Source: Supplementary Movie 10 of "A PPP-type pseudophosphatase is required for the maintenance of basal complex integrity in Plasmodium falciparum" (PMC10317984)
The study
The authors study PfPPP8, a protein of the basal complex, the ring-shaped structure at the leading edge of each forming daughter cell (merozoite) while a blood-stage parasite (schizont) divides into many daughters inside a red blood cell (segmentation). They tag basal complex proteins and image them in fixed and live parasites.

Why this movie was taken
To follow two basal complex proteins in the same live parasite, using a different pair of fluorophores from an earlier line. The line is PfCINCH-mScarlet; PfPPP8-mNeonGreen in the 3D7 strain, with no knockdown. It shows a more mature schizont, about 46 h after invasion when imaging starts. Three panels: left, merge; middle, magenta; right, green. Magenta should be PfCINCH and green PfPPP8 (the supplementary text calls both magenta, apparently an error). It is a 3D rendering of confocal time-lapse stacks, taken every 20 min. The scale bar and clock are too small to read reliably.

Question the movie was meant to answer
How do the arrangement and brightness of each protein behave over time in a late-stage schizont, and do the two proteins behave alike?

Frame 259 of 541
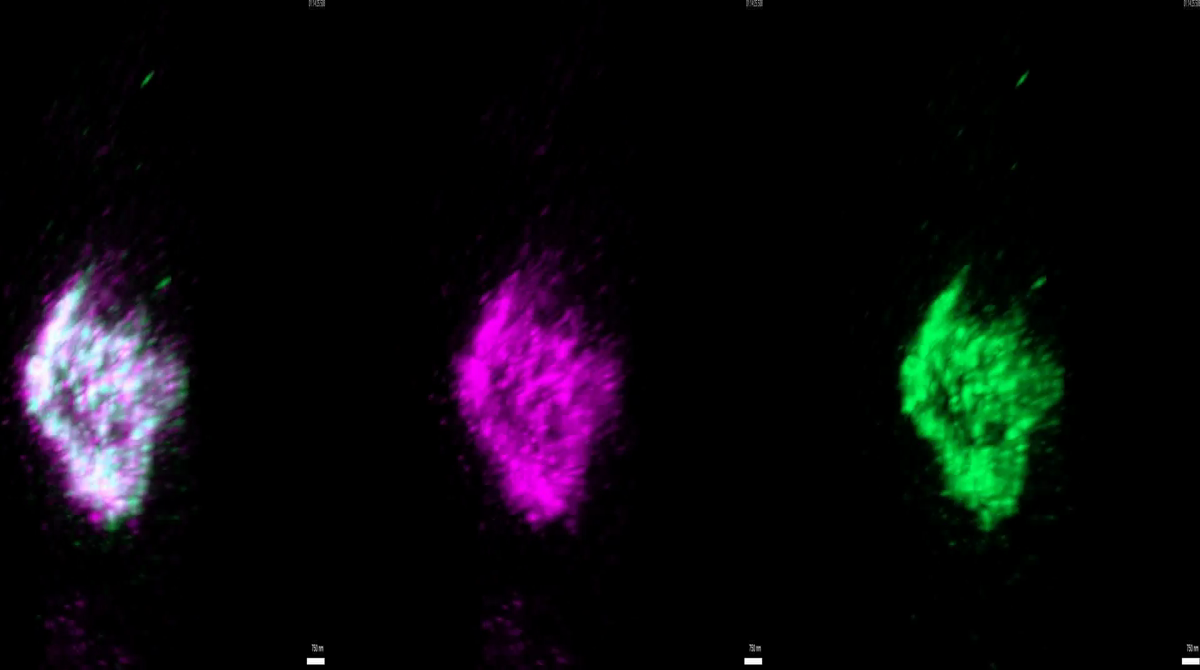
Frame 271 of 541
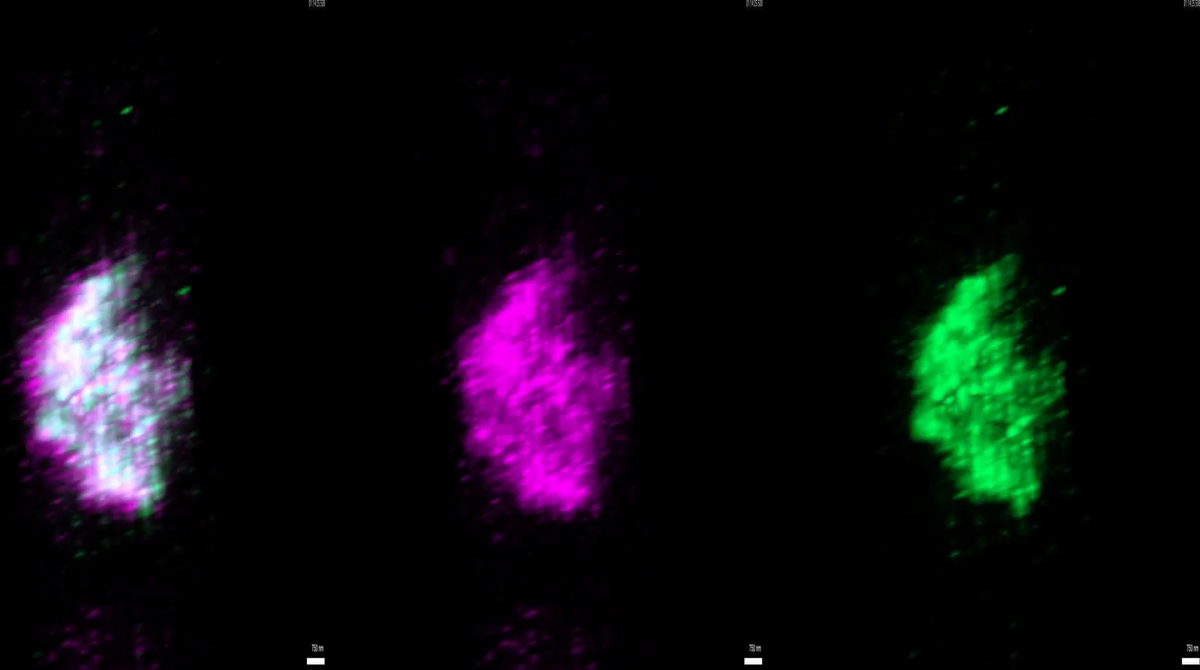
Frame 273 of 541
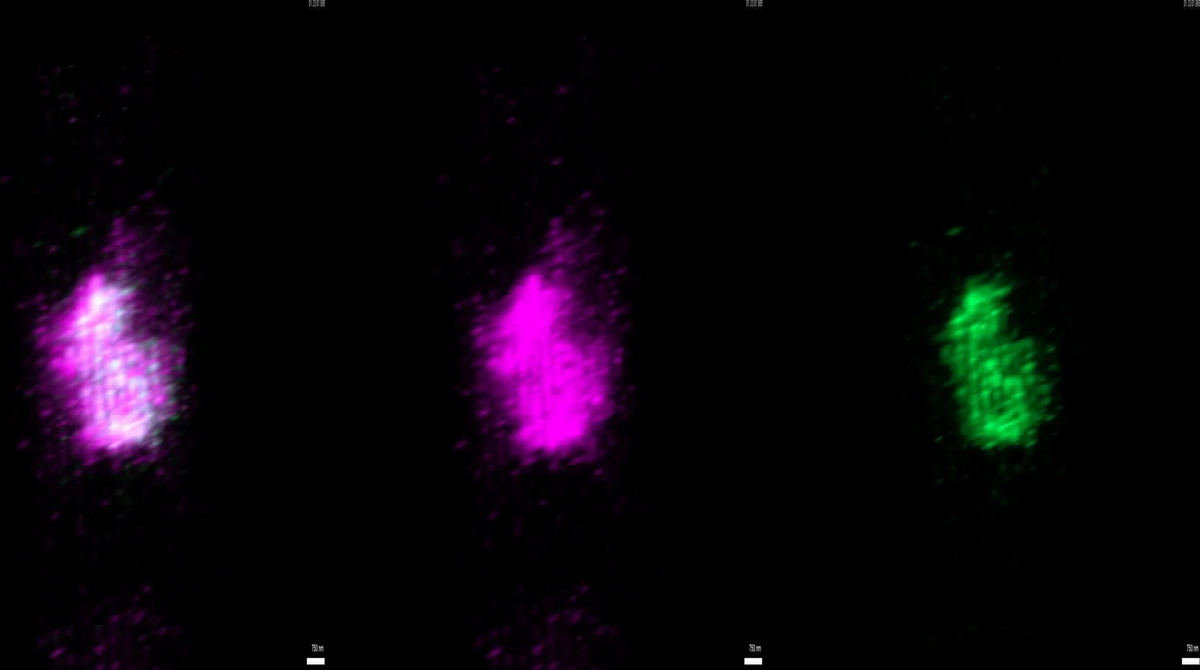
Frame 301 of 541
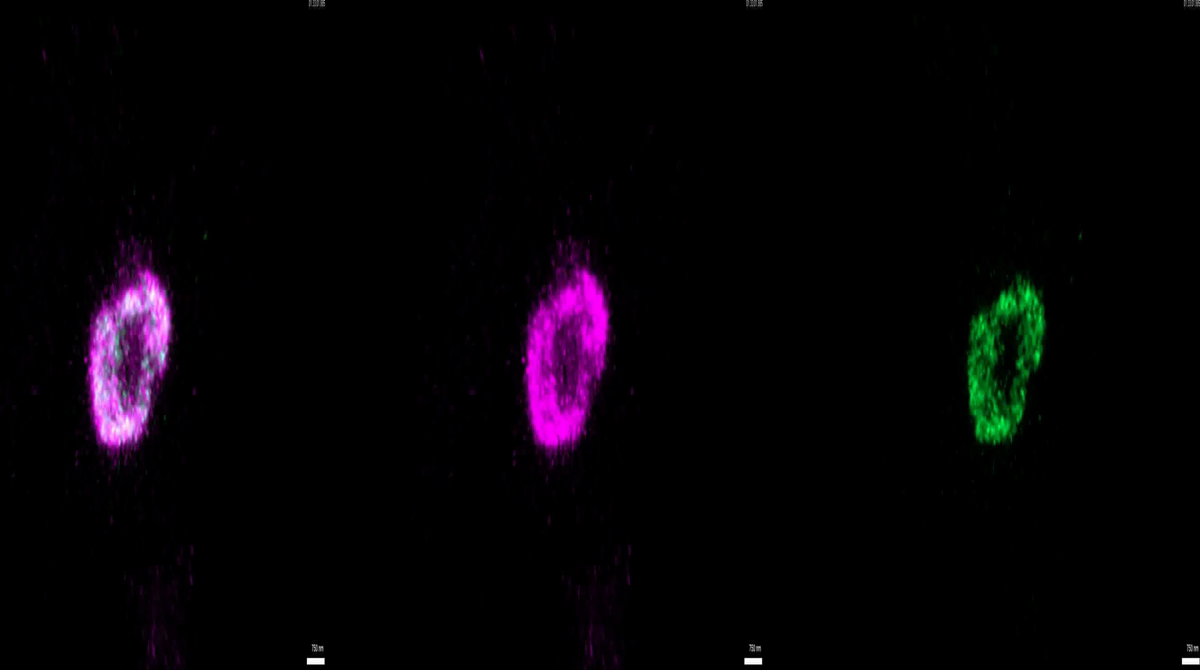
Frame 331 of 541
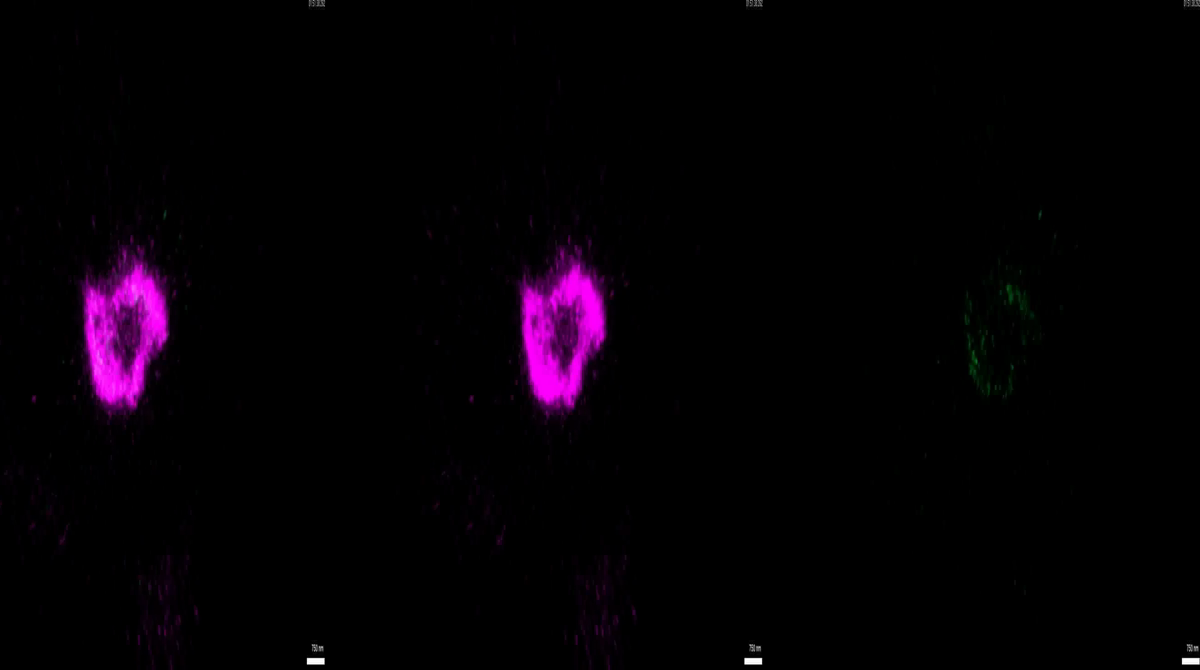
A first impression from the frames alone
The first PfPPP8 drop falls in the same interval as a sharp compaction of the ring field. Seen: across one stack change the PfPPP8 field becomes clearly shorter and dimmer together. The later face-on view (301) keeps the short shell, so viewing angle alone does not explain it. Inference: PfPPP8 departure may be coupled to ring contraction, either permitting the last constriction or following it. A rotation of the whole cluster between stacks could account for some of the shortening. The 20-min gap hides the order of the two events.

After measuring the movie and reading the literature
Ring protein fades as malaria division rings contract
In one dividing malaria parasite, the ring protein PfPPP8 loses about 60% of its displayed signal in the same 20 minutes that the cluster of division rings shrinks, but the shrinking was already well under way and the source paper already shows this fading during contraction.

Whether PfPPP8 loss and ring closure are causally tied cannot be tested here: no movie samples faster than 20 minutes or blocks contraction while following PfPPP8. What can be checked is the pixels and the order of events.

Malaria parasites divide by closing many small rings at once, and PfPPP8 and PfCINCH both sit on them. The first reader saw the PfPPP8 field become shorter and dimmer between two stacks. The change is real in this one schizont. Across frames 271/272, in what looks like the same view, total PfPPP8 falls to 0.40. PfCINCH, which stays bright, shrinks to 0.66 in area. Artificially dimming frame 271 barely shortens it, and combining face-on and edge-on views still gives a fall to 0.82, so neither dimming nor rotation is the whole story.

Two words do not hold. It is not the first drop: one stack earlier PfPPP8 fell to 0.82 while PfCINCH held at 0.98. Nor is it a separate sharp compaction: combined-view steps are 0.86, 0.90, 0.89, 0.96 and 0.82, and the hull was already 0.45 of its start. In fairness, by thresholded area it is the largest step, and it carries the largest absolute PfPPP8 loss.

All 3 other contracting schizonts lose PfPPP8 during contraction. In 3 of 4 counting this one, the largest loss comes after the largest shrinkage (Movies 8, 10, 11). Movie 7 speaks against an ordering: PfPPP8 is already half gone with the hull at 0.87. Step sizes also correlate positively in all 4 movies, though with p below 0.05 in only one, where the measure was unstable. In Movie 11 the first raw drop does coincide with a large compaction, but PfCINCH falls as much there. Movie 9, largely uncontracted, shows no collapse, only a mild late decline.

Inference: removal runs during contraction and more often follows compaction than precedes it. That argues weakly against PfPPP8 loss permitting contraction; the final closure is untested. These are rendered, clipped videos of four contracting schizonts.

The source paper already reports the phenomenon: PfPPP8 departs during contraction while PfCINCH brightens, supported by swapped fluorophores, a younger neighbour, immunoblots and expansion microscopy. Supplementary Fig. 12a,c plots the decline and shows this very schizont before and after, smaller and dimmer. Toxoplasma BCC4 is a comparable early-leaving ring protein. Only a tentative ordering is left, so I score the finding low.

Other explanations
1. PfPPP8 departure permits or triggers contraction: shrinkage begins before most of the loss in 3 of 4 schizonts; Movie 7 is the exception. A role in final closure is untested. The paper finds PfPPP8-deficient parasites fail to contract (mean ring diameter 0.73 to 0.60 um versus 0.96 to 0.13 um), which does not favour simple release but is confounded by ring breakage. About 10%.
2. Contraction itself triggers removal (a causal sub-case of the best explanation): fits 3 of 4, not Movie 7's early gradual loss; untested. About 15%.
3. A shared clock drives both independently: not distinguishable from 2 here.
4. Rotation: alters single views, unlikely to give the combined-view shrinkage. Under 5% as sole cause.
5. Thresholding or dimming: inflates the green shrinkage, but PfCINCH shrinks too and the gain control fails to reproduce it. Under 5% as sole cause.
6. Photobleaching: stepwise loss, loss with swapped fluorophores, and the paper's younger neighbour (its control; I did not measure it successfully) argue against it. Under 5% here, but it may add to Movie 7's slow decline.

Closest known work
PMC10317984 (opened; source, nearest): same protein, line, schizont and conclusion. Left as new: only an interval-by-interval ordering of shrinkage and loss, seen in 3 of 4 rendered movies.
PMC9360017 (opened, passages): Toxoplasma BCC4 is on budding daughter basal complexes and absent from the mature one while MORN1 remains; same kind of early-leaving component, different protein and organism, no size-linked live time course in the passages read.
PMC11175456 (opened, one PfPPP8 passage): later paper from the same laboratory on PfMyoJ and PfSLACR; PfPPP8 only as background there.
PMC6522492 (opened, passages): PfCINCH as an essential contractile ring protein; no PfPPP8 timing in the passages read.

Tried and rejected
Single fixed threshold (exaggerates green shrinkage). Face-view area alone (rotation; ratios 0.66 to 1.25 at one threshold). Hole-filled area in Movies 7 and 8 (unstable, e.g. 2.40 and 0.58 in Movie 8, 1.71 and 0.62 in Movie 7), replaced by convex hull. Fractional PfPPP8 loss as the ordering measure, because clipped black levels exaggerate late losses; absolute loss used instead. Step correlations: positive in all 4 but inconsistent. The outside-cluster column in a check is unusable as a bleaching control because its mask changes with cluster size. Movie 9 boundaries were not cleanly detected, so it is qualitative: PfPPP8 product 1.73 at the end after a peak of 2.29, a mild decline, hull 0.73, no collapse. Movies 3-6 were not opened, since they show PfBLEB and not PfPPP8; Movies 1-2 are fixed stacks.

